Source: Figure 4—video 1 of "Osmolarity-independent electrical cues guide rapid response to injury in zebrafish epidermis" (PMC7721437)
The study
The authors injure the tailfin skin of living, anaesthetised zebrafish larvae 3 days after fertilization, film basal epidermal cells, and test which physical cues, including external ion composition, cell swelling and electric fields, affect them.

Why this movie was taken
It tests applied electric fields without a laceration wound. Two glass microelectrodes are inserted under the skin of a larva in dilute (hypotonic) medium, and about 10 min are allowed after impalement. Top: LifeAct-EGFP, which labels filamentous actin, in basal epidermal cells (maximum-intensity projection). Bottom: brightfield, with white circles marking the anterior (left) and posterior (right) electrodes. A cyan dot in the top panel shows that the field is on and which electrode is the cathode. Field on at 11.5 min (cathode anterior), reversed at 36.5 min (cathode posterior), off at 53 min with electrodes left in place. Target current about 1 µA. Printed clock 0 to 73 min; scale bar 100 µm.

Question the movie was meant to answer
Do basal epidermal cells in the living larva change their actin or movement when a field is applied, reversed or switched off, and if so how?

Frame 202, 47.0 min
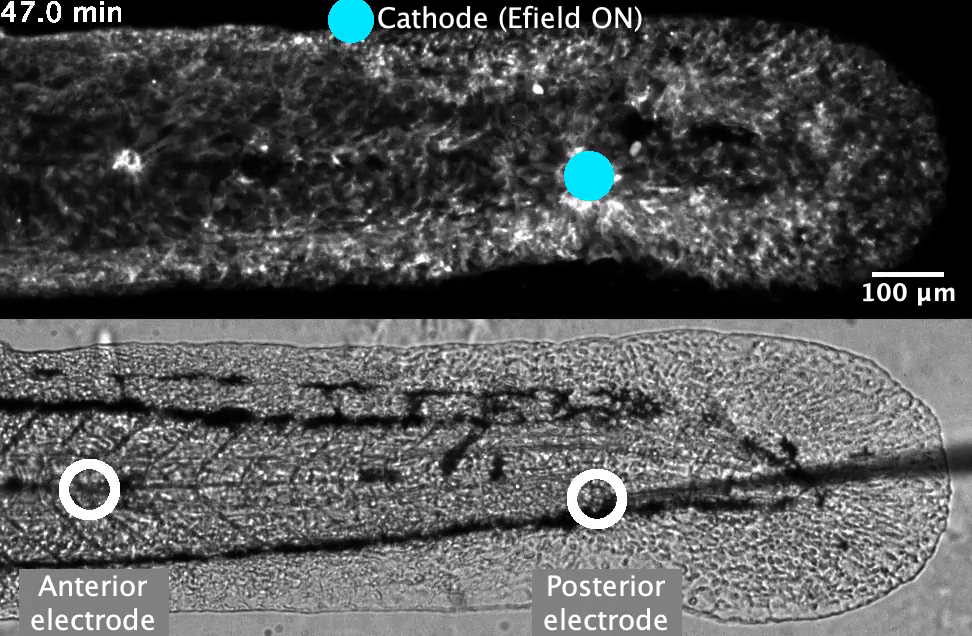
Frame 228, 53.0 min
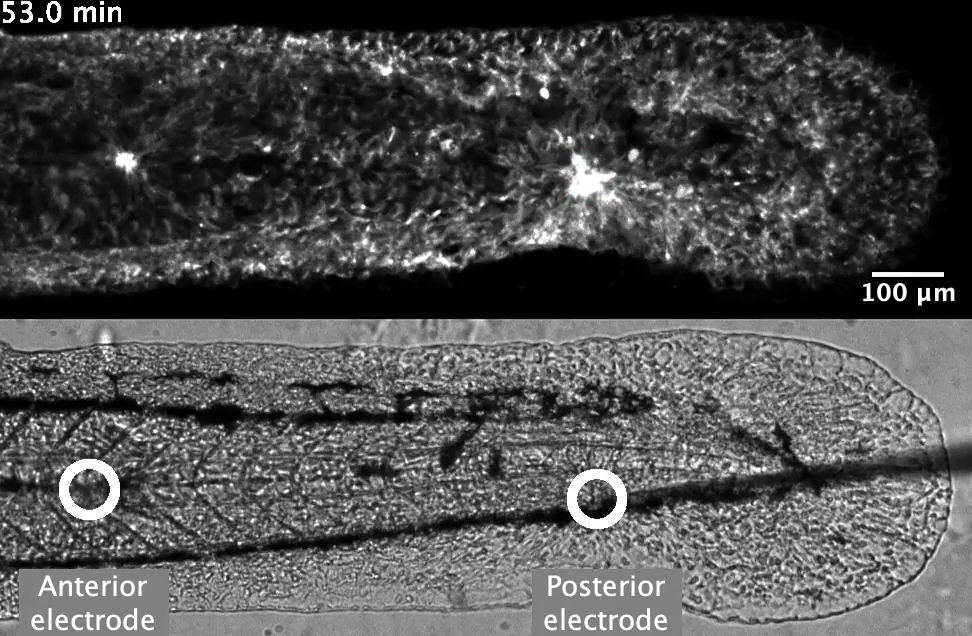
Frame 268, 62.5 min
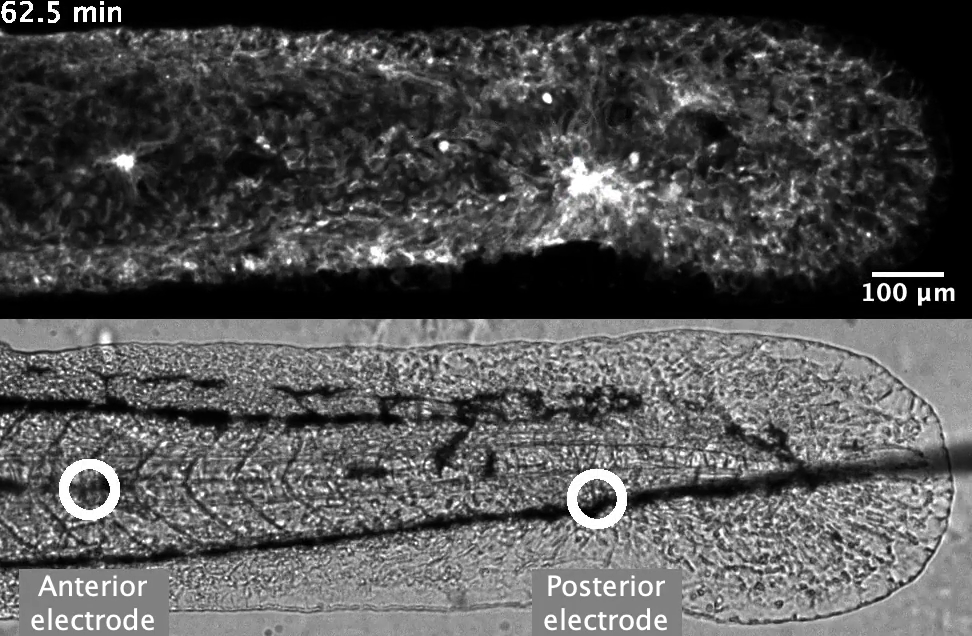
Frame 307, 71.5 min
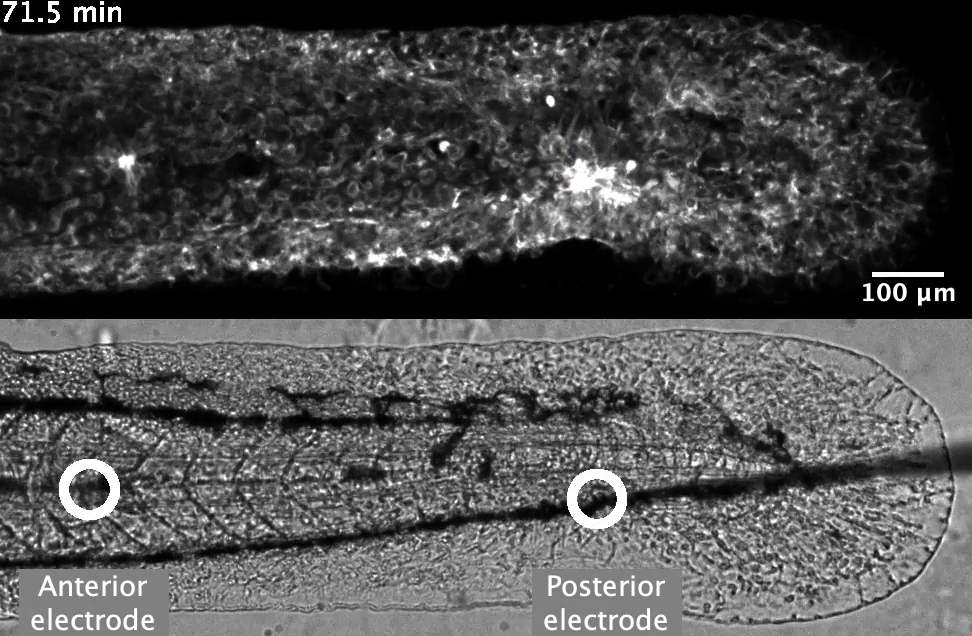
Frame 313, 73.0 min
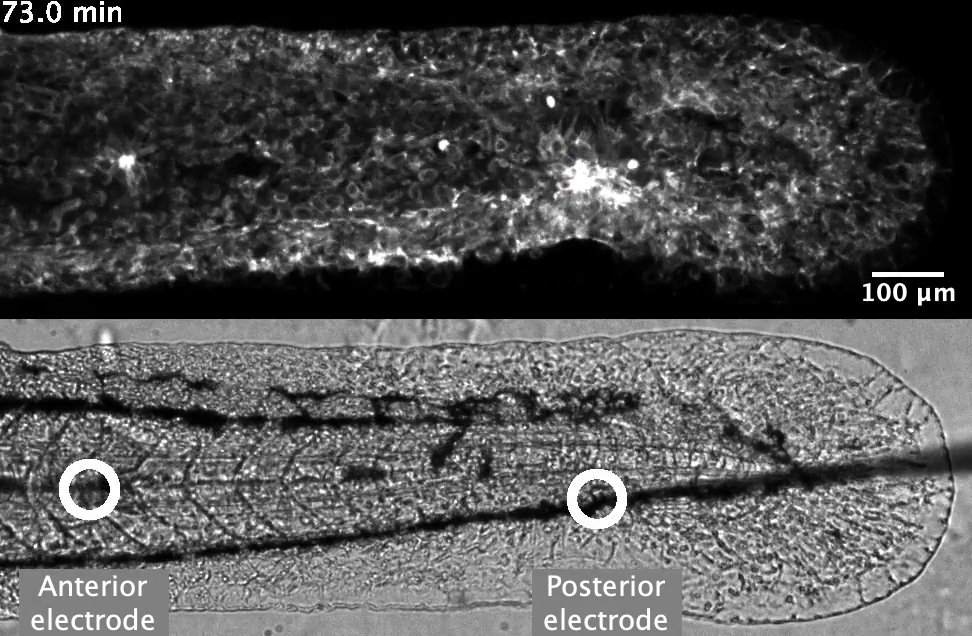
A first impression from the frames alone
Basal layer withdraws from the fin rim and leaves isolated rings behind. Seen: the LifeAct margin recedes to form a ventral notch, and the visible brightfield outline on either side moves much less. From about 60 min faint separate rings lie in the dark rim outside the main margin, and the caudal rim becomes ragged with dark gaps. Caution: the electrode label covers the brightfield rim directly below the notch, so separation there is not directly seen. Inference: basal cells may slide beneath an anchored periderm, with some cells detaching and staying behind, which would leave a periderm-only fin edge. Trunk movement explains part of the recession.

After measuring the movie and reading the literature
Bright basal skin recedes within intact fin outline
In one fish larva, after an electric field was reversed so that it drew deep skin cells toward an electrode in the tail, the brightly labelled cell layer pulled back about 20 micrometres from parts of the fin edge while the fin's outline stayed nearly still, leaving a clearer rim with some faint cells and strands for at least 20 minutes after switch-off.

Larval fin skin has an outer periderm and the basal cells labelled here. The first reader proposed that the basal layer leaves the fin rim while the outer skin stays. Deciding that needs a periderm label or section through the rim, an impaled larva without current, and a second field larva. None is available, so layer identity and cause are untested, in one larva.

What is seen: the bright LifeAct margin recedes from the brightfield outline in 5 of 5 measurable sectors, but at every threshold in only 2 of 5, the ventral trunk and the caudal ventral rim. At the ventral trunk the gap stays at 12.5-15 µm for 36.5 min, including 25 min with the cathode anterior, is 12.5 µm at 42 min and 35 µm at 61 min, while the outline moves 2 pixels. Brightfield granularity falls in the same band, and the outline stays sharp and continuous on both sides of the label.

What goes against a full withdrawal: in the lobe and dorsal fan the faint signal hardly recedes, so labelled material remains. The dorsal trunk margin moves outward. Lobe texture begins to fall, and caudal compartments appear, before the reversal. The fish shifts at the reversal, giving a step in the lobe, and about half to two thirds of the notch may be trunk movement. Gaps widen further after switch-off. The rings are mostly not isolated: 2 of 2 in the ventral trunk field lie at the margin, and the 1 traced back rounded up in place. One remnant in the lobe field does stay at the outline after a strand is lost.

Best explanation, 0.65: basal cells converge on the cathode, as the authors report between the electrodes, and at the fin edge no cells follow. The main rival, 0.25, is damage, blistering or a wound-like response of rim cells around the electrode shift; clear chambers bridged by strands fit either.

The source paper shows the waist in Figure 4C without comment, and I found no text on the rim. Xylazine disrupts basal cells under a normal-looking periderm, and trailing edges of cultured sheets in fields are known. What is left as new is recession of the bright basal layer inside a nearly fixed fin outline, unfilled 20 min after the field: an expected driver with an unreported outcome.

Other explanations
1. Damage, osmotic swelling, blistering or contraction of rim cells, or a wound-like response to the electrode/pose shift at 36.5-38 min (0.25, alone or as main cause): fits clear chambers with struts, rounding cells, early lobe and caudal change, and widening after switch-off. Against: ventral trunk rim unchanged for 36.5 min with both electrodes in and 25 min of current. It is not excluded.
2. Trunk/pose movement or channel misregistration as the whole cause (0.05): produces the step near 38 min, much of the notch, and possibly the outward dorsal trunk margin; but the ventral trunk gap opens gradually after 41.9 min against a nearly fixed outline.
3. Dimming, focus or rim leaving the z-stack (0.05): would fit the threshold dependence in lobe and dorsal fan; does not explain brightfield texture loss beside a sharp outline or opening of the ventral trunk gap at all levels.

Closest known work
Nearest opened: PMC7721437, the source: same larva and cathode-directed basal migration. Left as new: the bright layer's recession from the fin outline and lack of refilling in 20 min. Its fig1-video3 shows gaps between migrating basal cells after a wound, not at a fin rim.
PMC13072079 (opened): xylazine makes zebrafish basal keratinocytes disorganise and lose contact while the periderm looks grossly normal. Same: the layers behave differently. Differs: drug, no field, and the entire fin fold area shrinks, whereas here the outline nearly holds.
PMC8962779 (opened): edges of cultured epithelial sheets in and after a field; trailing edge follows the field and returns to control speed in under 30 min. Same: a trailing free edge. Differs: cultured monolayer with no outer layer.
PMC3527495 and PMC6975926: seen in search only, not opened.
From memory only, searched for and not found: a report from the same group on fluid-driven fissures in the basal layer after wounding. Untested lead that could make this less new.

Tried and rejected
An automatic texture-free-width measure stayed at 12.5 µm because it caught the outline itself; discarded and replaced by texture in bands (then 17). Dorsal trunk outline clipped at row 22 and legend text in the window for frames 60-215; gap discarded, LifeAct margin reported. Brightfield texture in the notch window was the printed label; discarded. Polar outline in the caudal dorsal sector failed before frame 48 and at some later frames. Wound movies show dim, streaked distal flaps and gaps but have no brightfield, so cannot test an intact outline. The first version of this report said the observation was confirmed and gave 0.7 and 0.4; lowered after counting sectors by threshold and listing early lobe change.

